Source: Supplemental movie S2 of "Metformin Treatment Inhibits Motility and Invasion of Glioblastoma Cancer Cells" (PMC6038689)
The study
The authors treat cultured human glioblastoma/astrocytoma cell lines (SF268 and U87) with metformin, a drug used for type 2 diabetes, and test survival, 2D movement, adhesion to collagen, invasion and PI3K/Akt signalling.

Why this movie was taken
It is the treated half of a random-motility comparison; a separate movie (S1) shows untreated SF268 cells. Here SF268 cells were treated with 2.5 mM metformin for 24 h and filmed moving freely in serum-containing medium on a stage heated to 37°C, with a 20x objective. It is a single greyscale panel of transmitted light (it looks like phase contrast; the mode is not stated for this assay), with no fluorescent marker. The methods give one image every 60 s or every 3 min for 2 h; the 121 frames fit 60 s, but this is not stated for this file. No clock or scale bar is printed. Individual cells were tracked to measure path length and net displacement.

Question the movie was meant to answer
How do individual metformin-treated SF268 cells move and change shape over the recording, and does this differ from untreated cells?

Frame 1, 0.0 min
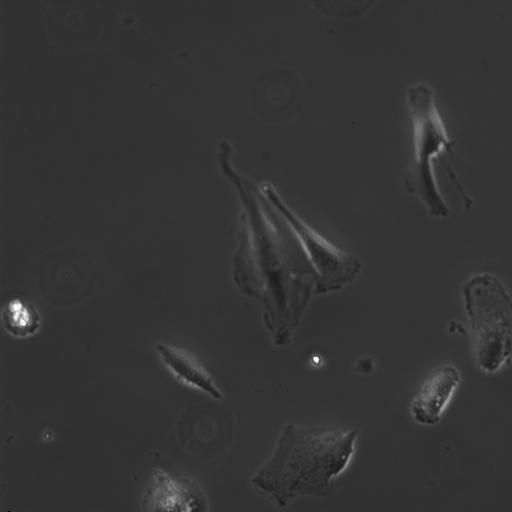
These are human SF268 glioblastoma cells, sparse enough that most crawl alone, after 24 h in metformin. A crawling cell of this type normally pushes its front forward by polymerising branched actin into a thin lamellipodium, grips the substrate through integrin adhesions, and uses myosin II to pull the body forward and release the tail. PI3K, making PIP3 at the membrane and recruiting Akt, helps to bias where protrusion occurs. In other work metformin inhibits mitochondrial complex I and activates AMPK, so it could limit the energy or signalling behind this cycle; the movie tests how far treated cells still travel and reshape.

At the start most cells are attached and spread, so the drug has not stripped them from the dish. The central cells, touching or overlapping, have flat fans at one end and long, narrow processes at the other, a front–tail polarity that suggests migration, though one frame cannot show direction. A nearby spindle-shaped cell has little visible lamella, while a broad polygonal cell is spread with concave edges, probably under contractile tension between adhesions. The compact cell at the left border holds very bright, lobed material within a darker rim; it may be blebbing, dying or poorly attached. Without the untreated movie, none of these shapes can be credited to metformin.

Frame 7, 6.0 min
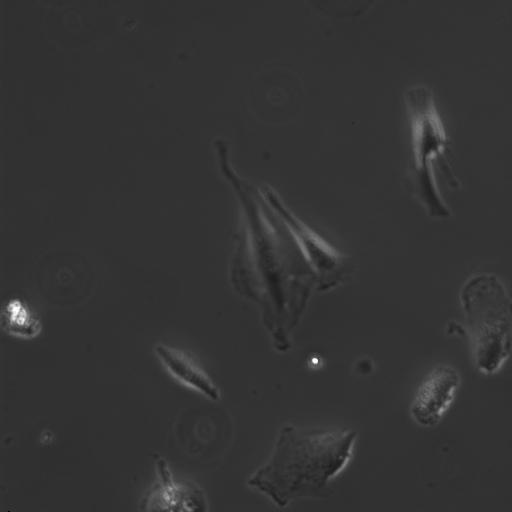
Over these six minutes the cells remodel their edges, while their bodies stay almost in place. The left-border cell pushes its thin rim outward on one side, from a round margin through a ragged one to a broad skirt, while the bright lobes stay at the opposite side. This is probably actin-driven spreading, so the cell looks alive and partly attached, weakening my earlier suggestion that it might be dying, though blebbing is not excluded.

Retraction runs alongside. The upper-right cell shortens its slender side process, probably as adhesions at the tip release and myosin II pulls it in. The right-hand central cell draws back the outer edge of its fan, so that fan is not steadily advancing; slight defocus may exaggerate its thinning. The cell at the lower border already has a stout finger lying tilted over its rounder body, and swings it nearly upright between about 4 and 6 minutes. Its length hardly changes, so this is pivoting about the base rather than growth, as expected of a process whose tip is not stuck down.

The spindle and polygonal cells barely change. Treated cells can therefore still protrude and retract, but so far without clear net travel.

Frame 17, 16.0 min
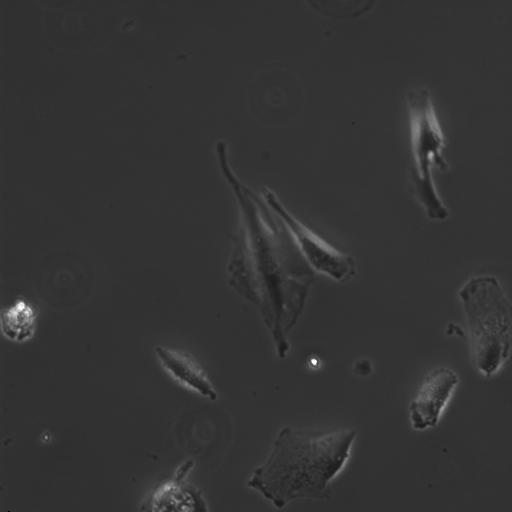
The right-hand central cell gives up most of its fan. Between about 6 and 12 minutes the flat sheet's lower side draws in, and the broad end narrows to roughly half its starting width, leaving a blunt club with only a thin rim that edges slightly outward afterwards. Its thin tail stays put, so the cell loses its likely front without travelling; failing adhesion under the lamella or weaker actin assembly could explain that. Focus was soft until about 10 minutes, but the narrow shape persists once the image sharpens.

The left-border cell also loses the broad skirt on its one side within a few minutes and regains a rounder outline, while its bright lobes rearrange into a single knob opposite a thin, ribbed rim. My reading of stable spreading was therefore too strong: it is cycling protrusions without firm adhesion, probably by ruffling or blebbing. The upper-right cell reels its side process in to a stub, continuing the earlier retraction.

The lower-border cell's finger swings from one side of its body to the other, with the largest swing in the last two minutes, so its tip is probably still unanchored. The left-hand central cell's tapered lower tip lengthens a little. The spindle and polygonal cells hold their places; their sharper texture probably reflects refocusing.

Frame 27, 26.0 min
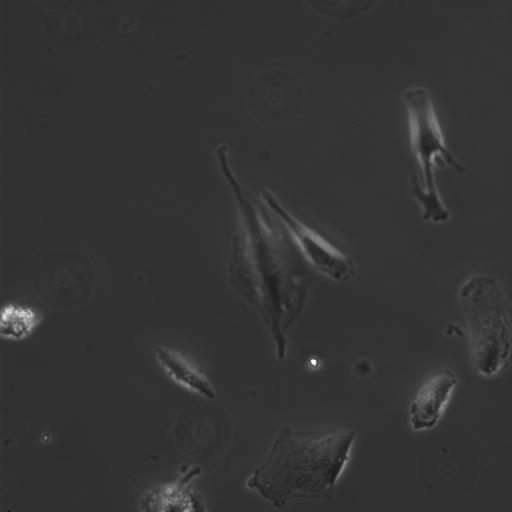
The upper-right cell replaces its retracted side process with a new one. From about 19 to 21 minutes a second, thin process emerges just beside the stub; it lengthens quickly to 26 minutes, probably through actin polymerisation, while the old stub shrinks. The cell has therefore switched sites on the same flank rather than reversed the earlier retraction. Meanwhile the thin sheet beside its lower end withdraws, so the shaft there becomes a stalk ending in a small, pointed foot with a fine strand along one side. The opposite end stays broad. Both ends apparently grip while tension draws out the cytoplasm between them, so the cell reshapes without clear net travel.

The left-border cell loses its single bright knob within a few minutes, then pushes a faint rim out on the side facing open dish and spreads across the field edge. This new direction supports unstable, cycling protrusion. The lower-border cell's finger gains a small dark piece at its side from about 17 minutes. It looks like a fork when touching and separates in other frames, so it is a loosely held fragment or debris, not a stable branch.

The central pair and the polygonal cell largely hold position, and the spindle draws in its lower tip slightly. Net displacement remains small, though whether metformin causes this needs the untreated movie.

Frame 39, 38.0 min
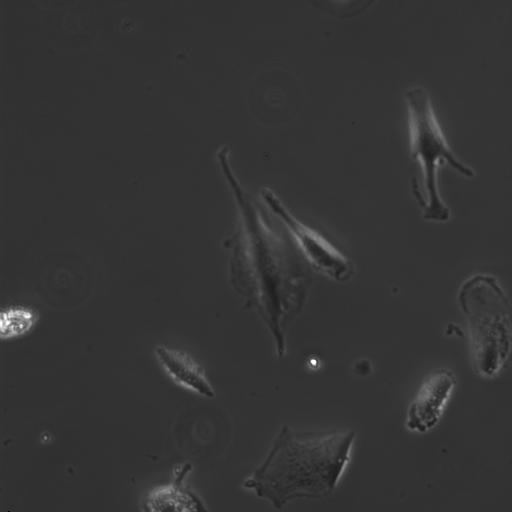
The upper-right cell finishes the outgrowth that began before 26 minutes. Its side process gets longer and straighter and is close to its full length by about 34 minutes, while its lower foot and opposite end stay put. Actin polymerisation probably drove the tip forward, and the anchored ends leave the cell branched rather than polarised for travel.

The left-hand central cell starts a new protrusion on its free flank: a small dark bud at about 32 to 34 minutes becomes a short hook standing clear of the cell margin by 38. This is probably local actin growth from the edge of a lamella that has otherwise stopped advancing.

Elsewhere protrusion fails to persist. The left-border cell gradually withdraws the faint rim facing open dish and becomes a smoother oval with distinct bright lobes inside; part of it now lies beyond the field, so its smaller outline is not proof of shrinking. The right-hand central cell's narrowed end holds its place without rebuilding a fan. The lower-border cell's finger swings upright by about 36 minutes and leans again, with the small dark piece still at its side.

The oval cell at lower right pushes its lumpy lower end outward a little, probably by ruffling or small blebs. The spindle largely holds its place and the polygonal cell extends one corner slightly, so treated cells still spend their activity mainly on reshaping.

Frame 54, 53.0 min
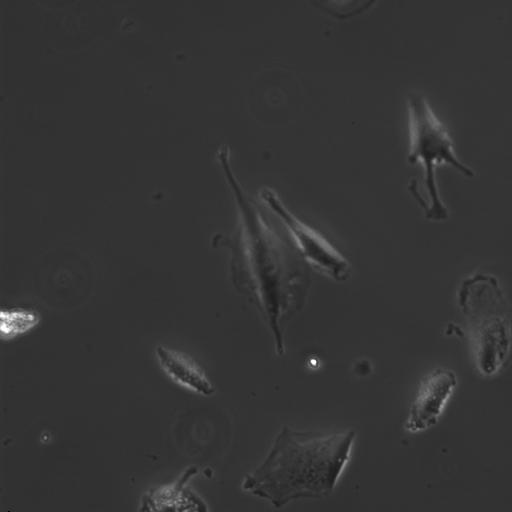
The treated cells are still redistributing their cytoplasm rather than travelling. The upper-right cell draws back its upper end slightly, splits it into two prongs, and gathers a broad, triangular body at the branch point. By about 50 minutes a small knob also shows at the corner opposite the side process. The shaft to its lower foot carries a fine strand whose free tip now stands well clear. The foot and side-process tip barely move, so the outgrowth has stalled. Myosin II tension between anchored ends could explain this: it would shorten the less firmly held end and leave thin processes where adhesions persist. That might become a directional step, but the foot has not advanced.

The left-border cell changes from an oval to a blunt wedge as its bright contents shift, consistent with continuing instability. The small dark piece that had stayed beside the lower-border cell's finger appears on its other side at about 44 minutes and settles on the dish by about 46, while the finger goes on swinging independently. It was therefore free by then, whether shed from the cell or merely debris that had stuck to it.

The oval cell narrows its lumpy lower end, and the left-hand central cell lengthens its flank hook steadily outward. The spindle's lower tip blunts slightly; the polygonal cell largely stays put.

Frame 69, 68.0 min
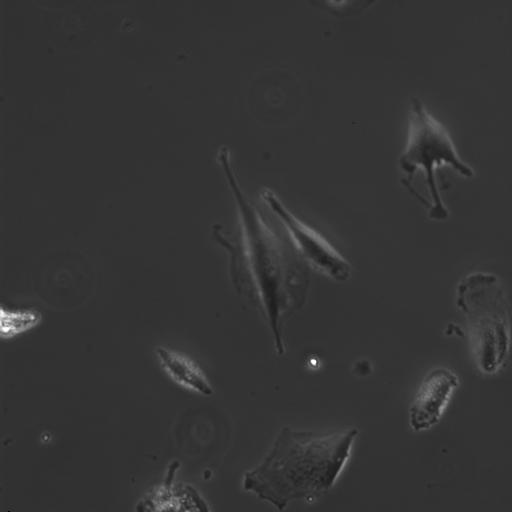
The upper-right cell turns its branched shape into a broader, triangular one, moving cytoplasm toward its lower side. Its upper end loses one of two prongs and comes to a single point, while the body fills in toward the side process and the small knob at the opposite corner enlarges into a blunt lobe. The fine strand from the foot lengthens toward that lobe and its tip meets it, or nearly so, at about 66 to 70 minutes. Protrusion at the lower corners with withdrawal above is the best hint yet of a directional step. Myosin II tension could explain the arched edge between the corners, but the foot and side-process tip still hold their places, so the cell has not clearly travelled.

The lower-border cell's finger swings upright between about 58 and 60 minutes, while the detached piece stays where it settled. The oval cell draws in its lumpy lower end and its upper end edges outward slightly. The left-hand central cell's hook lengthens into a slim process continuous with the cell margin, whereas the left-border cell remains a wedge with shifting contents. The spindle and polygonal cells barely move.

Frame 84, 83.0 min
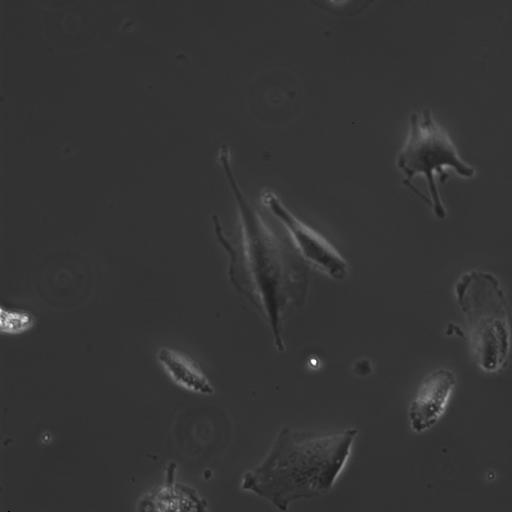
The upper-right cell carries its contraction further, shortening from its upper end while its lower side stays put. Most of this withdrawal is over by about 75 minutes, and the upper end again finishes in two thin prongs, so the single point I described at 68 minutes was transient. These prongs look like tethers left on remaining adhesions as myosin II pulls in the rear. The cell body compacts above the arched edge and the blunt lower lobe persists, but the foot shrinks to a narrow tip in the last few minutes and the side process barely advances. Rear retraction without a matching advance in front makes this only a partial step.

The right-border cell behaves differently. Its broad, ruffled upper margin creeps outward, with ruffles moving back from the edge, while its opposite, rounded end is drawn in by a similar small amount. Front and rear moving together is what coupled crawling should look like, although the step is very slow.

The left-border cell draws its wedge back into a blunt, rounded end, losing another protrusion. The left-hand central cell's hook straightens and extends slightly, perhaps by tip growth, while its partner shortens a little from both ends. The spindle's upper tip blunts and the oval cell's outline smooths, both with little displacement. The polygonal and lower-border cells largely hold their places.

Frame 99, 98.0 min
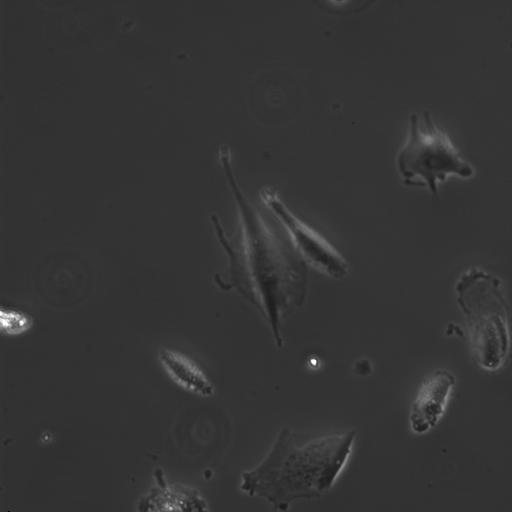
The upper-right cell releases its lower foot and reels in the stalk, mostly between about 86 and 93 minutes, leaving a short spike under the body. Adhesions there probably failed under myosin II tension. The fine strand, which now runs from the stalk to the lower lobe, folds up toward the body with it. This weakens my earlier reading of a partial step downward: having first withdrawn its upper end, the cell now withdraws the lower one too. Its two upper prongs keep their tips in place and look longer as the body between them recedes, as expected of tethers on surviving adhesions. The side process ends in a rounded knob without advancing, so the cell compacts rather than travels.

The left-hand central cell pushes out a second short hook on the same flank, starting as a bud at about 88 minutes, probably by local actin growth. Its partner's narrow upper tip becomes a bright, flickering knob from about 89 minutes, probably a rounded, ruffling end. The right-border cell's ruffled margin creeps farther outward, continuing its slow advance.

The lower-border cell raises round, rimmed bulges at about 95 and 97 minutes, each gone or reshaped a minute later; such rapid swellings are probably blebs. Its finger tips sideways in the last two minutes. The oval cell's lower end turns lumpier again. The left-border cell shuffles its bright contents, and the spindle and polygonal cells largely stay put.

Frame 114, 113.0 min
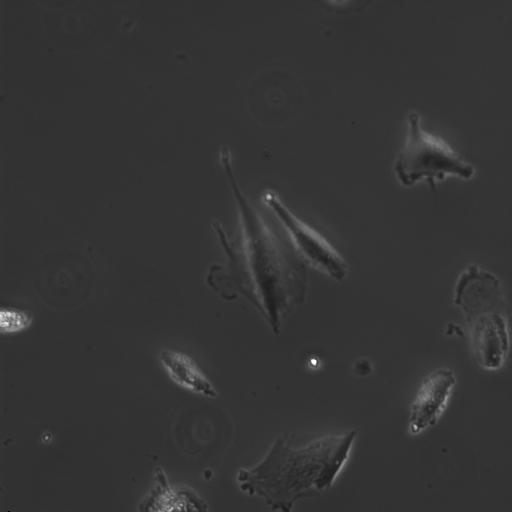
The left-hand central cell turns its second flank hook into a rounded lobe with a ruffled rim. It grows gradually across the interval, as a small lamellipodium would if branched actin were pushing a broad front. The cell's lower tail shortens over the same minutes, progressively rather than in one snap, so the cell may be reorienting toward that flank. Its body has not followed, however, and the first hook is slightly withdrawn.

The upper-right cell loses one of its two upper prongs between about 106 and 112 minutes, and its lower spike thins to a faint thread. Failing adhesions under myosin II tension would explain both. The fine strand, drawn up against the body, becomes part of its lower border as the gap behind it closes, so the cell absorbs an old process instead of leaving it behind. The remaining three-cornered outline suggests a contractile cell held at a few points, still without clear travel.

The partner cell's upper tip stays rounded and bright, flickering from minute to minute, without moving: an active end that makes no headway. The oval cell smooths its lumpy end again. The polygonal cell edges one corner outward, while the spindle and left-border cells stay in place.

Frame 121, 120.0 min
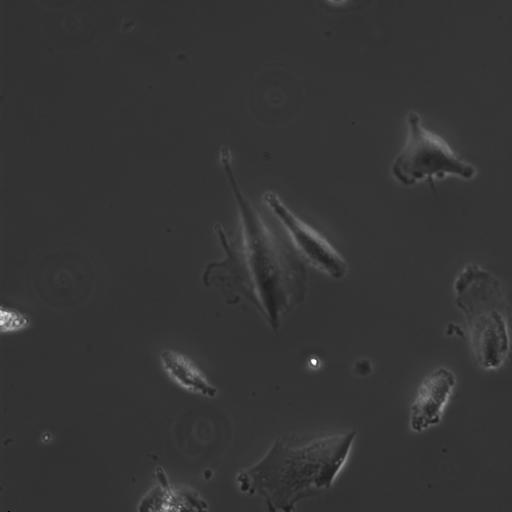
The left-hand central cell keeps spreading its flank lobe. The outer rim edges a little farther out and its upper part now runs up toward the first hook, while the lower rim thins and loses its ruffled contrast. Branched actin is probably still advancing a flattening lamellipodium. The tail shortens slightly again, but the body has not followed, so reorientation remains only a possibility.

The upper-right cell rounds and slightly extends its lower lobe beside the faint thread, while its other corners hold. The right-border cell's arched upper ruffle breaks up, leaving a flatter sheet ruffled mainly at one corner. The oval cell's lower end turns lumpy again and the left-border cell tapers to a narrower tip. The partner's upper tip, bright on and off for nearly half an hour, fades by about 118 minutes while the rest of the field stays in focus; it probably flattened or stopped ruffling.

Over two hours, most of these treated cells repeatedly protruded and retracted with little net travel. The right-border cell is the exception, having moved its front and rear the same way, though by only a small part of its length. Whether metformin causes the low travel needs the untreated tracks.

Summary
These SF268 cells still run the motility cycle after 24 h in metformin, but in most of them protrusion, adhesion and retraction are poorly coupled, so they mostly reshape in place. Actin probably drives the new edges and myosin II the retractions, though neither is labelled. The right-hand central cell loses its fan by about 12 min and stays narrow to 120 min. The upper-right cell retracts its side process, grows a new one beside the stub (about 20–34 min), draws in its upper end (mostly 60–75 min) and releases its lower foot (86–93 min), ending as a compact triangle a little over half its earlier length. The left-hand central cell grows flank hooks from about 34 and 88 min; the second becomes a spreading lobe while its lower tail shortens steadily (98–120 min). The polygonal cell stretches by advancing one corner while its far edge stays, and the spindle slowly shortens. The right-border cell alone moves its ruffled front and its rear the same way. The left-border cell cycles protrusions and lies partly out of view, so its late outline is truncated.

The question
The movie answers the first half partly and cannot answer the comparison alone. Most treated cells stay within a fraction of a body length of where they began while their edges change often. The right-border cell, the clearest crawler, advances its front by about a tenth of its length in 121 frames. In untreated movie S1, one broad fan-shaped cell moves front and rear together by about a fifth of its length over the same number of frames. That fits slower travel after metformin, but it is one cell against one, S1 is much more crowded, and neither scale nor frame interval is given. A spread cell in the DMSO movie (S5) also keeps its place, so low travel is not unique to metformin. A small common shift of cells and debris in the first 20 min should be subtracted when tracking. In HeLa cells, metformin depleted lamellipodia and filopodia (PMC7173373); here both sheet-like and finger-like protrusions still form, so any defect would lie more in their persistence and coupling than in making them.

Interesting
First, the right-hand central cell loses its fan between about 6 and 12 min and never rebuilds it, whereas the right-border cell keeps a ruffling front throughout. This could mean falling local Rac or PI3K activity, or inhibition by its touching neighbour. The loss is clear, the cause unknown. Image Rac and PIP3 reporters in isolated and touching cells, with and without metformin.

Second, the left-hand central cell's second hook becomes a broad lobe between 98 and 120 min, as its tail shortens. A thin process may seed a new front and turn the polarity axis. I am fairly sure of the shape change, unsure of reorientation. Film longer with actin and centrosome markers, and inhibit Arp2/3.

Third, a small dark piece appears beside the lower-border cell's finger from about 17 min, stays close to it to about 43 min, then lies on its other side at 44 min and is fixed on the dish from about 46 to 120 min. It could be a shed fragment of the finger or debris that stuck to it. Confidence is low. A membrane dye and higher magnification would test it.

